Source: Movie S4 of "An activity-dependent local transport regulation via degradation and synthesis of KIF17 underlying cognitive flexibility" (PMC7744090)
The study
The authors use cultured mouse hippocampal neurons and mice to ask how neuronal activity affects the amount and transport of KIF17, and what the 3' untranslated region (3'UTR) of its mRNA does.

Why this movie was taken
It is a high-magnification view of dendrites of a hippocampal neuron (about 21-24 days in culture) expressing Kaede-KIF17(-)3'UTR: the fluorescent protein Kaede joined to the KIF17 3'UTR, without the KIF17 coding region. Existing Kaede was first converted from green to red with a 405-nm laser, so the green form reports Kaede made afterwards; it appears to be shown here in white on black. NMDA (50 µM, 5 min, Mg-free solution) was then applied and washed out; imaging began 1-3 min later. Single panel: a transmitted-light still comes first, then fluorescence. Red lines are drawn outlines of the dendrites, not signal; a white arrow marks a spot chosen by the authors. Confocal, about 59.8 min, a frame every 1.5-3.5 min; no printed clock. Scale bar 10 µm.

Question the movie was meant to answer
Does the reporter signal in the dendrites change after NMDA stimulation, and if so where, when and in what form?

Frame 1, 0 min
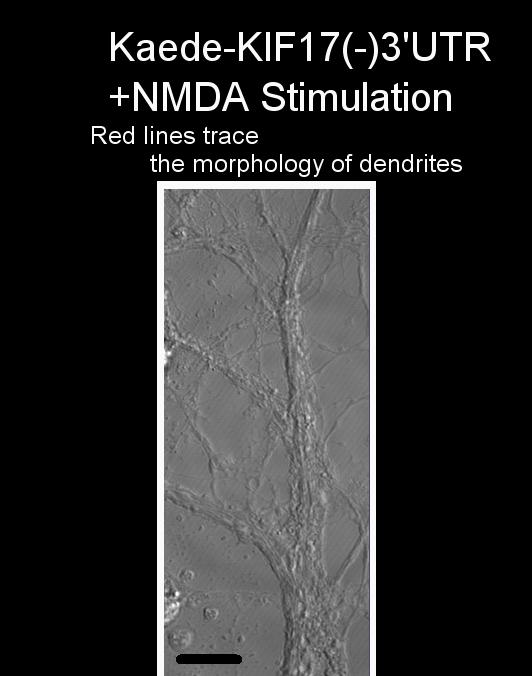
The dendrites of this hippocampal neuron both receive synaptic input and can make protein locally: selected mRNAs, often guided by sequences in their 3'UTRs, travel out from the soma in RNA granules, and ribosomes translate them near synapses. In other work, KIF17 moves along dendritic microtubules carrying vesicles with GluN2B-containing NMDA receptors, so its supply could affect how many receptors reach synapses. Here the KIF17 3'UTR is attached to Kaede alone. The reporter has no motor domain, so its behaviour should reflect what the UTR does to the mRNA, plus any diffusion of the Kaede protein.

NMDA in Mg-free solution opens NMDA receptors without their Mg²⁺ block, letting Ca²⁺ in, which can both trigger and restrain translation. Because older Kaede was photoconverted, a rise in the unconverted form would indicate newly made protein, although Kaede made in the soma could also diffuse in.

This transmitted-light still shows only anatomy. A thick trunk, nearly 10 µm across at its widest, narrows as it gives off branches, so the soma probably lies beyond its wide end. Thin neurites, probably including axons, cross around it. The main processes look continuous, without obvious beading that would suggest excitotoxic injury. Reporter level and synaptic activity cannot be read yet.

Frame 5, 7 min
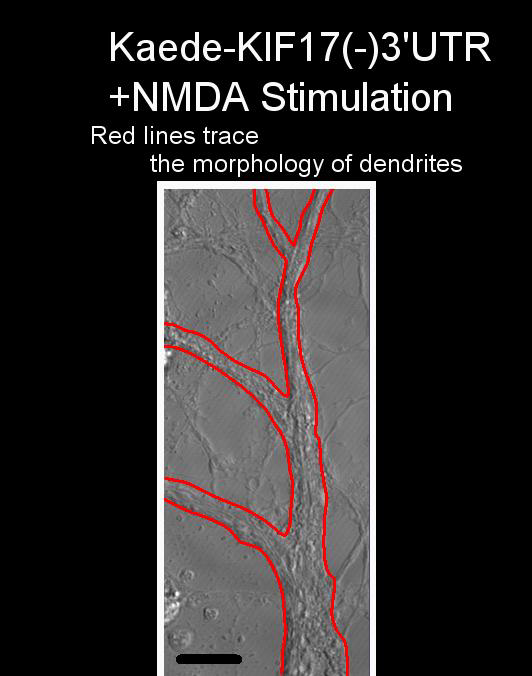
The dendrites show no change, and that says nothing about their response to NMDA: the same transmitted-light still appears to have been held with outlines added, so the labelled 7 min cannot be read as 7 min of stable physiology. Kaede fluorescence is still not shown.

The outlines do define the compartment in which new reporter would matter. A trunk gives off two side branches, then narrows to about 2-3 µm before forking. Branch points like these are where mRNA granules and cargo on microtubules must take one path or another, and where freely diffusing Kaede would split between branches. The thin neurites crossing the field are left out, probably because they are axons or belong to other cells. At its base the trunk is about 9-10 µm wide, thick for one dendrite, so it may include neurites running alongside; reporter could then fill only part of the outlined width.

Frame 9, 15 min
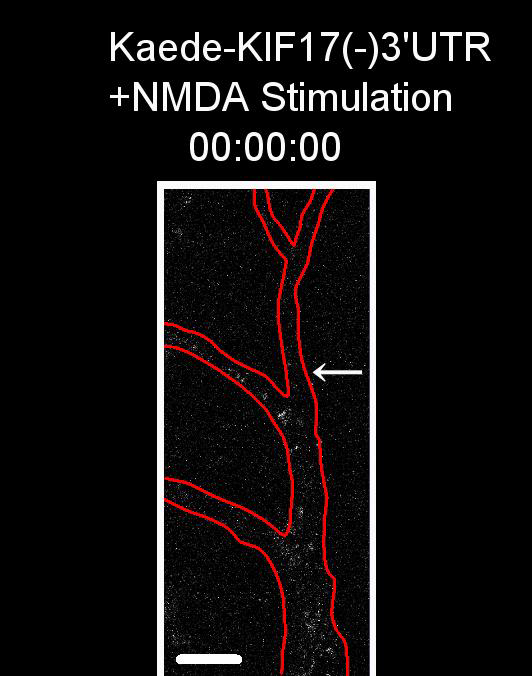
The dendrites enter the fluorescence series with very little unconverted Kaede. The printed clock reads 00:00:00, so this is the baseline, 1-3 min after NMDA washout, and not 15 min of response.

Faint signal, barely above detector noise, lies patchily in the trunk's wide base, as a small cluster where the upper side branch leaves the trunk, and as a few specks along that branch. The narrower trunk beyond, including the arrowed stretch, is almost empty. Freely diffusing Kaede should fill the cytoplasm smoothly, so these specks may be Kaede that escaped photoconversion, Kaede held near sites of synthesis, or autofluorescent lysosomes, which are common in neurons this old.

Translation driven by NMDA probably contributes little yet, because a new Kaede chain must fold and mature its chromophore before it glows. Later signal can be judged against this dark start, but without a pre-NMDA fluorescence image the stimulus's immediate effect cannot be measured.

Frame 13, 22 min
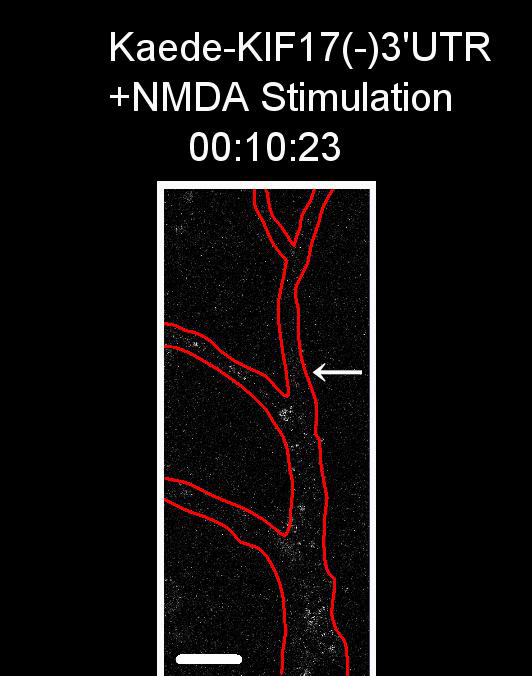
About 11-13 min after NMDA washout (clock 10:23), the dendrites have not yet built up a clear pool of new Kaede. The trunk base and the cluster at the upper branch point look at most slightly brighter, within the flicker between scans, and the arrowed stretch and the distal fork remain nearly empty. A speck in the upper side branch stands out only now, so it needs to persist before it counts as new reporter.

The branch-point cluster has stayed put throughout. Free Kaede, even as a tetramer, should spread over micrometres within seconds, so this signal is probably held in an organelle or bound, or replenished locally. Faint patches also persist outside the outlines, which favours autofluorescence or neighbouring cells for some of the signal.

The lack of a clear rise does not show that the UTR is unresponsive: chromophore maturation could hide early translation, and NMDA may also briefly restrain protein synthesis.

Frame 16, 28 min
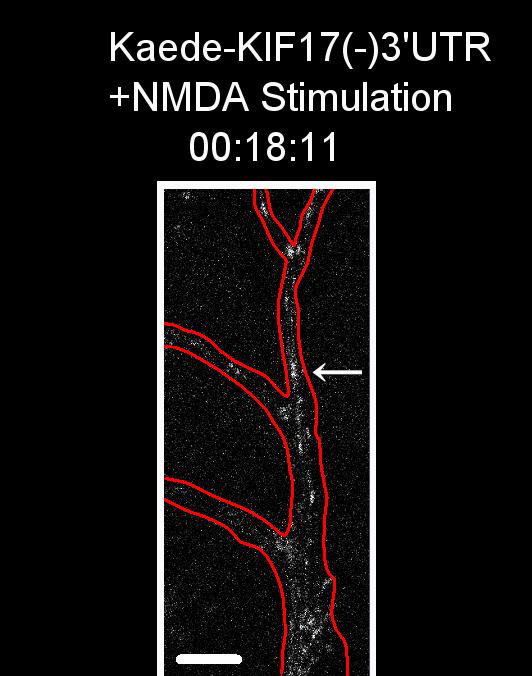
The dendrites now show a clear rise in unconverted Kaede, about 19-21 min after NMDA washout (clock 18:11). It began one scan earlier: by 15:35 the junction with the lower side branch had nearly tripled above background, while the trunk base, that branch, the distal fork and its daughters also rose. By 18:11 mean dendritic signal is about 2.7 times its early level, with the largest gain in the fork and the arrowed stretch. The upper side branch has barely changed; its speck persists.

This fits newly made Kaede becoming visible after a delay for synthesis and chromophore maturation. Its form is mixed: foci lie at the fork and along the trunk, but the trunk base holds a fine-grained haze in a lane about 4-5 µm wide, roughly half the outlined width, so some Kaede may be soluble and the rest of the outline another neurite. Sites nearly 60 µm apart rise together, which fits synthesis at several places, but diffusion from the soma could cover this between scans.

Old specks brighten a little at 15:35, so focus may add to the first step, yet they were nearly as bright at 05:11-07:47 while the dendrites were dark. Without a translation blocker, a local origin stays unproven.

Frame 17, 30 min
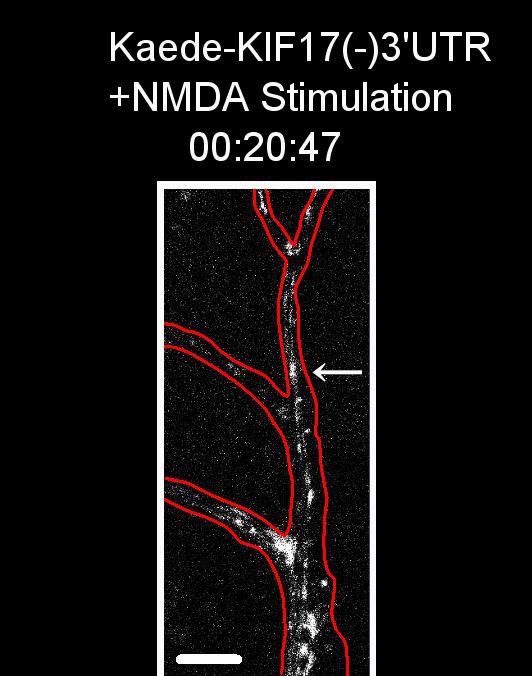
About 22-24 min after NMDA washout (clock 20:47), the neuron's unconverted Kaede signal rises sharply, doubling across the labelled dendrites in under 3 min. The steepest gain is proximal: the junction with the lower side branch goes from a haze to one of the brightest sites, that branch fills with diffuse signal carrying a few foci along its first stretch, and the trunk base brightens both in foci and in the haze between them. The foci near the arrow and at the distal fork persist, which strengthens the case for new reporter, while the upper side branch gains nothing.

The response is therefore uneven between branches, perhaps because mRNA translated there was unevenly distributed. A Kaede chain takes roughly a minute to make but longer to mature, so a jump this fast probably reflects a cohort made earlier becoming fluorescent. The proximal signal and its diffuse part leave room for soluble Kaede supplied from the soma alongside local synthesis.

A focus or gain change is an unlikely cause: the background, the old cluster and specks in the upper side branch, and a patch outside the outlines all stay level while the labelled dendrites double.

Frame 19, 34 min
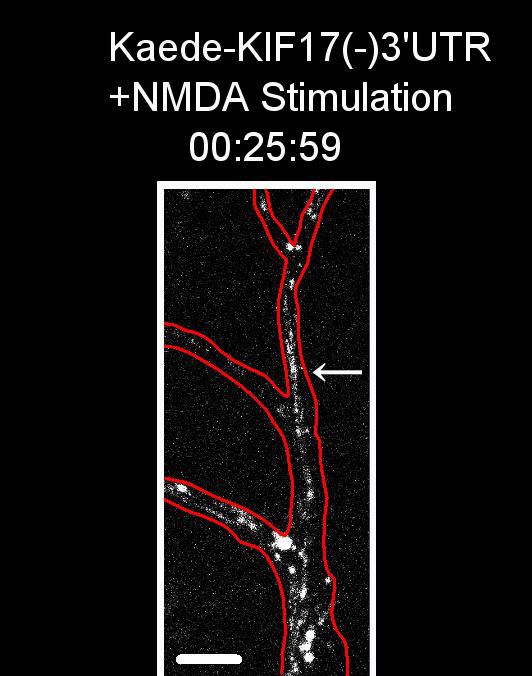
The neuron's unconverted Kaede is becoming concentrated in compact structures more than it is rising, about 27-29 min after washout (clock 25:59): mean dendritic signal stays within about 10% of its 20:47 value. At the lower side branch's junction, a ragged patch tightens into one very bright body with small puncta beside it, and foci in the trunk base also round up. Farther out in that branch, a streak appears by 23:23 and shortens into a bright spot by 25:59, as expected if a carrier arrived and settled, though local synthesis could also do this.

The arrowed stretch keeps its signal as a more continuous thread, the distal fork keeps its foci, and some mid-trunk foci fade. The upper side branch still gains little, so the branch difference persists.

Kaede held at translation sites is possible, but tetrameric Kaede may also aggregate, as reported in COS-7 cells (PMC2872819), or gather in lysosomes or autophagosomes. Bright spots therefore need not mark where synthesis occurs. Specks in the upper side branch and outside the outlines dim by 23:23, so a small focus shift contributes, but it would not by itself explain the new distal spot.

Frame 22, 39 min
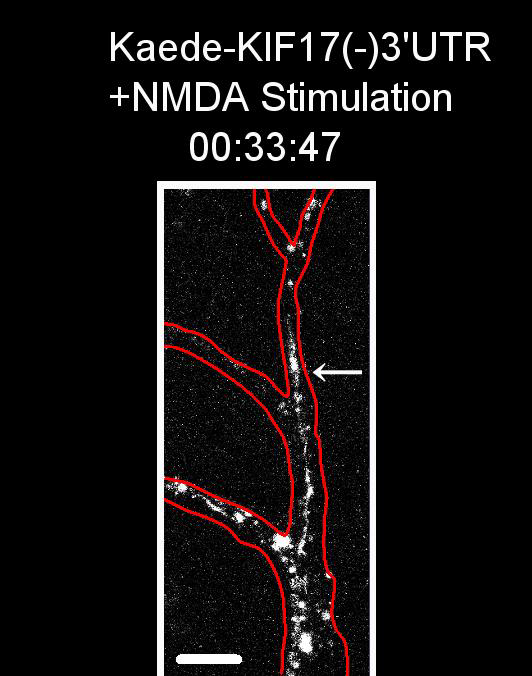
The neuron now mostly redistributes a reporter pool that has stopped climbing, about 35-37 min after washout (clock 33:47); mean dendritic signal has been level since 25:59. In the mid-trunk, scattered foci give way by 28:35 to a thin thread more than 10 µm long that persists in later scans. The lower side branch also gains a wavy thread between its bright spots, though this one fades and returns. Near the arrow, signal gathers into an elongated body while the stretch just distal to it loses more than half of its signal, consistent with movement or clustering over a few micrometres toward the soma. Foci in the trunk base have merged into one large body, and those at the junction and distal fork stay in place.

The mid-trunk thread's persistence argues against a passing focus shift. Threads much narrower than the dendrite mean this signal is not free cytosolic Kaede; it probably follows tubular organelles or carriers lined up on microtubules. Mitochondrial autofluorescence is unlikely to explain threads that arose in a dark dendrite, though Kaede could lie along mitochondria. The upper side branch remains dim, so the branch difference holds.

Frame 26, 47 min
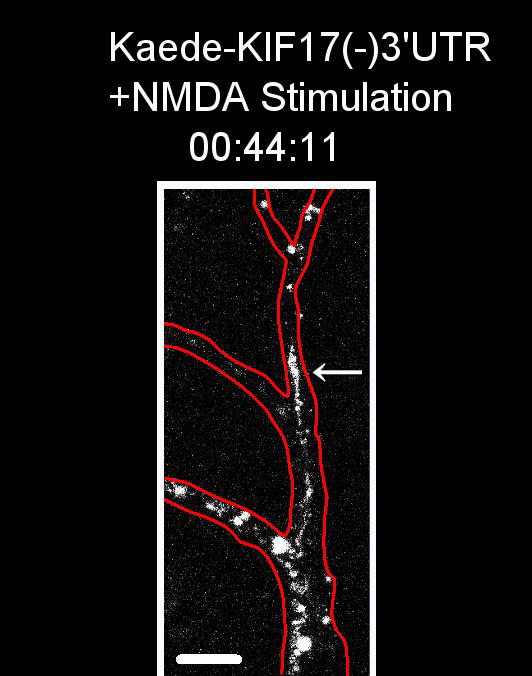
The neuron now largely holds its reporter pool in place, about 45-47 min after washout (clock 44:11). No new region lights up. The large bodies at the lower branch junction and trunk base, and the distal fork foci, persist through every scan, with shifts of only about half a micrometre or less, so they are probably anchored or confined organelles. A plateau could mean that the NMDA-linked burst of synthesis has ended or is balanced by loss, though bright sites near saturation could hide further gains. The lower side branch brightens by about a third at 44:11, but specks in the upper side branch strengthen too, so a small return of focus may explain this better than new synthesis.

The finer signal keeps reorganising. The lower side branch's thread is gone by 36:23, leaving patches and compact spots, while the mid-trunk thread persists but dims. By contrast, the elongated body near the arrow strengthens by 36:23 and stays, trailing small puncta toward the soma. This suggests continued gathering into carriers or endolysosomes, but scans 2.6 min apart would miss fast motor runs.

The upper side branch is still dim. If it belongs to this neuron, 20 min of nearby signal has not filled it, which would argue against a freely diffusing pool; it may instead be a neighbour's.

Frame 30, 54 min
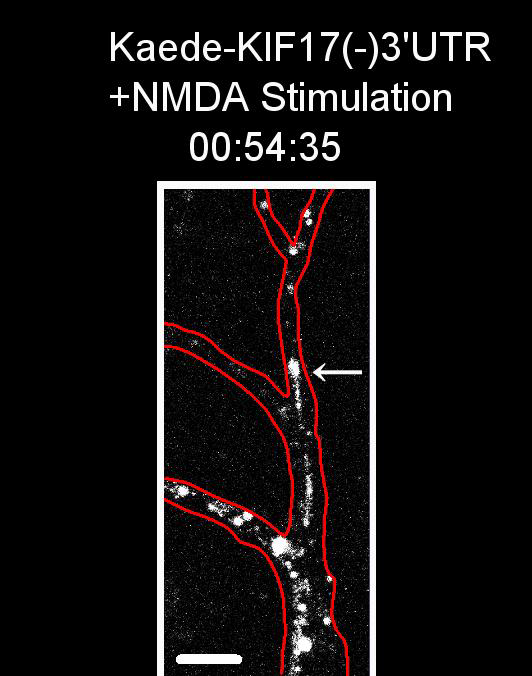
About 56-58 min after washout (clock 54:35), the neuron is mainly packing reporter it already has into tighter bodies, with no sign of a second wave of synthesis: mean dendritic signal has not climbed since 46:46. Near the arrow, the tapered body 4-5 µm long stays elongated through 51:59, then is a bright, compact body about 3 µm long at 54:35, with a thin thread still leading toward the soma. Its distal tip has drawn back as its core brightened, so merging or shortening of a carrier explains this better than local translation alone. The mid-trunk thread also straightens into a shorter streak.

The large proximal bodies and the fork foci stay anchored. In one distal daughter branch, a cluster loses its fainter member by 51:59, and the two puncta left have shifted nearly 1 µm toward the fork since 44:11, more than the fork foci have, so reporter-bearing organelles there still creep. The upper side branch remains dim.

Endolysosomes remain possible, but unconverted Kaede dims in acid (pKa about 5.6), so such bright bodies are probably only mildly acidic, or are cytosolic aggregates.

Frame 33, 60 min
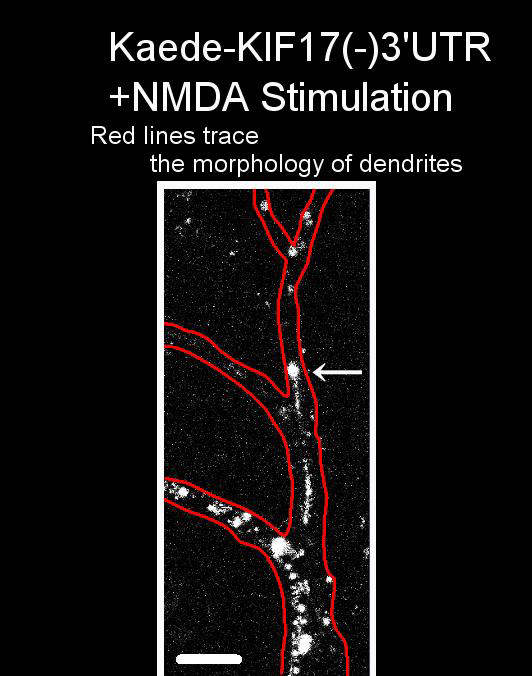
The neuron ends the recording holding its reporter rather than visibly adding more, about 61-63 min after NMDA washout (last scan 59:47, then held under the caption). Near the arrow, the compact body becomes rounder and its trailing thread thins, consistent with a carrier or organelle finishing its consolidation. The large proximal bodies stay anchored, and the row of puncta in the trunk base is essentially unchanged, so little sorting is visible there now.

The distal fork foci keep their brightness and only the puncta in one daughter branch dim slightly, so there is no general loss of distal reporter. More specks appear outside the outlines in the last two scans, from debris or a small focus change.

Overall, unconverted Kaede rose in the dendrites from about 15-20 min, unevenly between branches and partly as a haze, then gathered into threads and compact bodies. With no motor domain in the reporter, this fits UTR-supported synthesis followed by packaging, but without unstimulated, UTR-lacking or translation-blocked neurons here, neither NMDA dependence nor local synthesis is proven by this recording.

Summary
Dendrites can make protein locally from mRNAs that their 3'UTRs help deliver and regulate. Here the KIF17 3'UTR is attached to Kaede without a motor domain, and unconverted Kaede is intended to report protein made after photoconversion. Times are from the clock, which starts 1-3 min after NMDA washout.

The dendrites held little signal from 00:00 to 13:00. A first faint rise at 15:35, at the lower branch junction, trunk base and distal fork together, was followed by a clear rise at 18:11 and a doubling by 20:47, a delay that fits synthesis plus chromophore maturation. The upper side branch gained almost nothing.

From about 26 min, mean dendritic signal stayed nearly level and the neuron mainly reorganised this pool. Foci and haze became compact bodies, threads formed in the mid-trunk and lower branch, and signal gathered near the arrow as the stretch distal to it emptied. By 54:35 the elongated body near the arrow had compacted, and it was rounder at 59:47. The large proximal bodies and distal fork foci stayed in place, probably anchored or confined. A modest late gain, mostly in the lower branch from 44:11, went with brighter old specks and may be focus.

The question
Yes, reporter signal rises after NMDA, and the movie shows this clearly. Mean dendritic signal above background is about five times higher at 20:47 than at 10:23, in the trunk, lower side branch and distal fork. It begins as foci on a fine-grained haze, then forms threads and compact bodies (44:11, 59:47). The background and old specks in the upper branch did not brighten at 20:47, so focus or gain does not explain the jump.

Alone, this movie cannot show that NMDA or the UTR caused the rise, or that synthesis was dendritic. The paper's other movies help. In Movie S2, an unstimulated neuron shows no rise over 68 min while a stimulated one does, in soma and dendrites. In Movie S5, anisomycin, which blocks translation, largely prevents the rise, while actinomycin D, which blocks transcription, does not. In Movie S3, dendrites described as isolated from the soma still gain signal, although much of it appears in one scan when the background also rises. These support NMDA-dependent translation of existing mRNA, partly in dendrites. None is a UTR-lacking control, so the UTR's role stays open, and here a somatic contribution remains possible. This is one neuron without a pre-NMDA fluorescence image.

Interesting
1. The upper side branch stays dim while its neighbours brighten. Its dendrite may have less reporter mRNA or less active translation, or may belong to a non-expressing neuron; reporter also fills only about half of the trunk base's outline, so unlabelled neurites probably run alongside. The difference is clear, its cause unknown. A cell fill, the converted Kaede channel and FISH for the reporter mRNA would separate these.

2. Kaede without a KIF17 cargo or motor domain gathers into threads and bodies instead of filling the dendrite. Early haze suggests that some was soluble before it condensed; Movie S2's stimulated neuron likewise goes from even fill to puncta. Aggregates are plausible, since Kaede forms them in COS-7 cells (PMC2872819) and the legend of Movie S3 invokes aggregation, but endolysosomes or autophagosomes are not excluded. I am confident that the late signal is mostly not freely diffusing, but not of its identity. LAMP1, LC3 and mitochondrial markers, FRAP, and a monomeric reporter would test it.

3. The brightest body settles at the lower branch junction, and foci persist at the distal fork. Branch points may trap carriers or hold translation machinery, but the upper branch point does not brighten, so this is tentative. Fast imaging with microtubule, ribosome and mRNA markers, plus local translation block, would distinguish capture from synthesis.

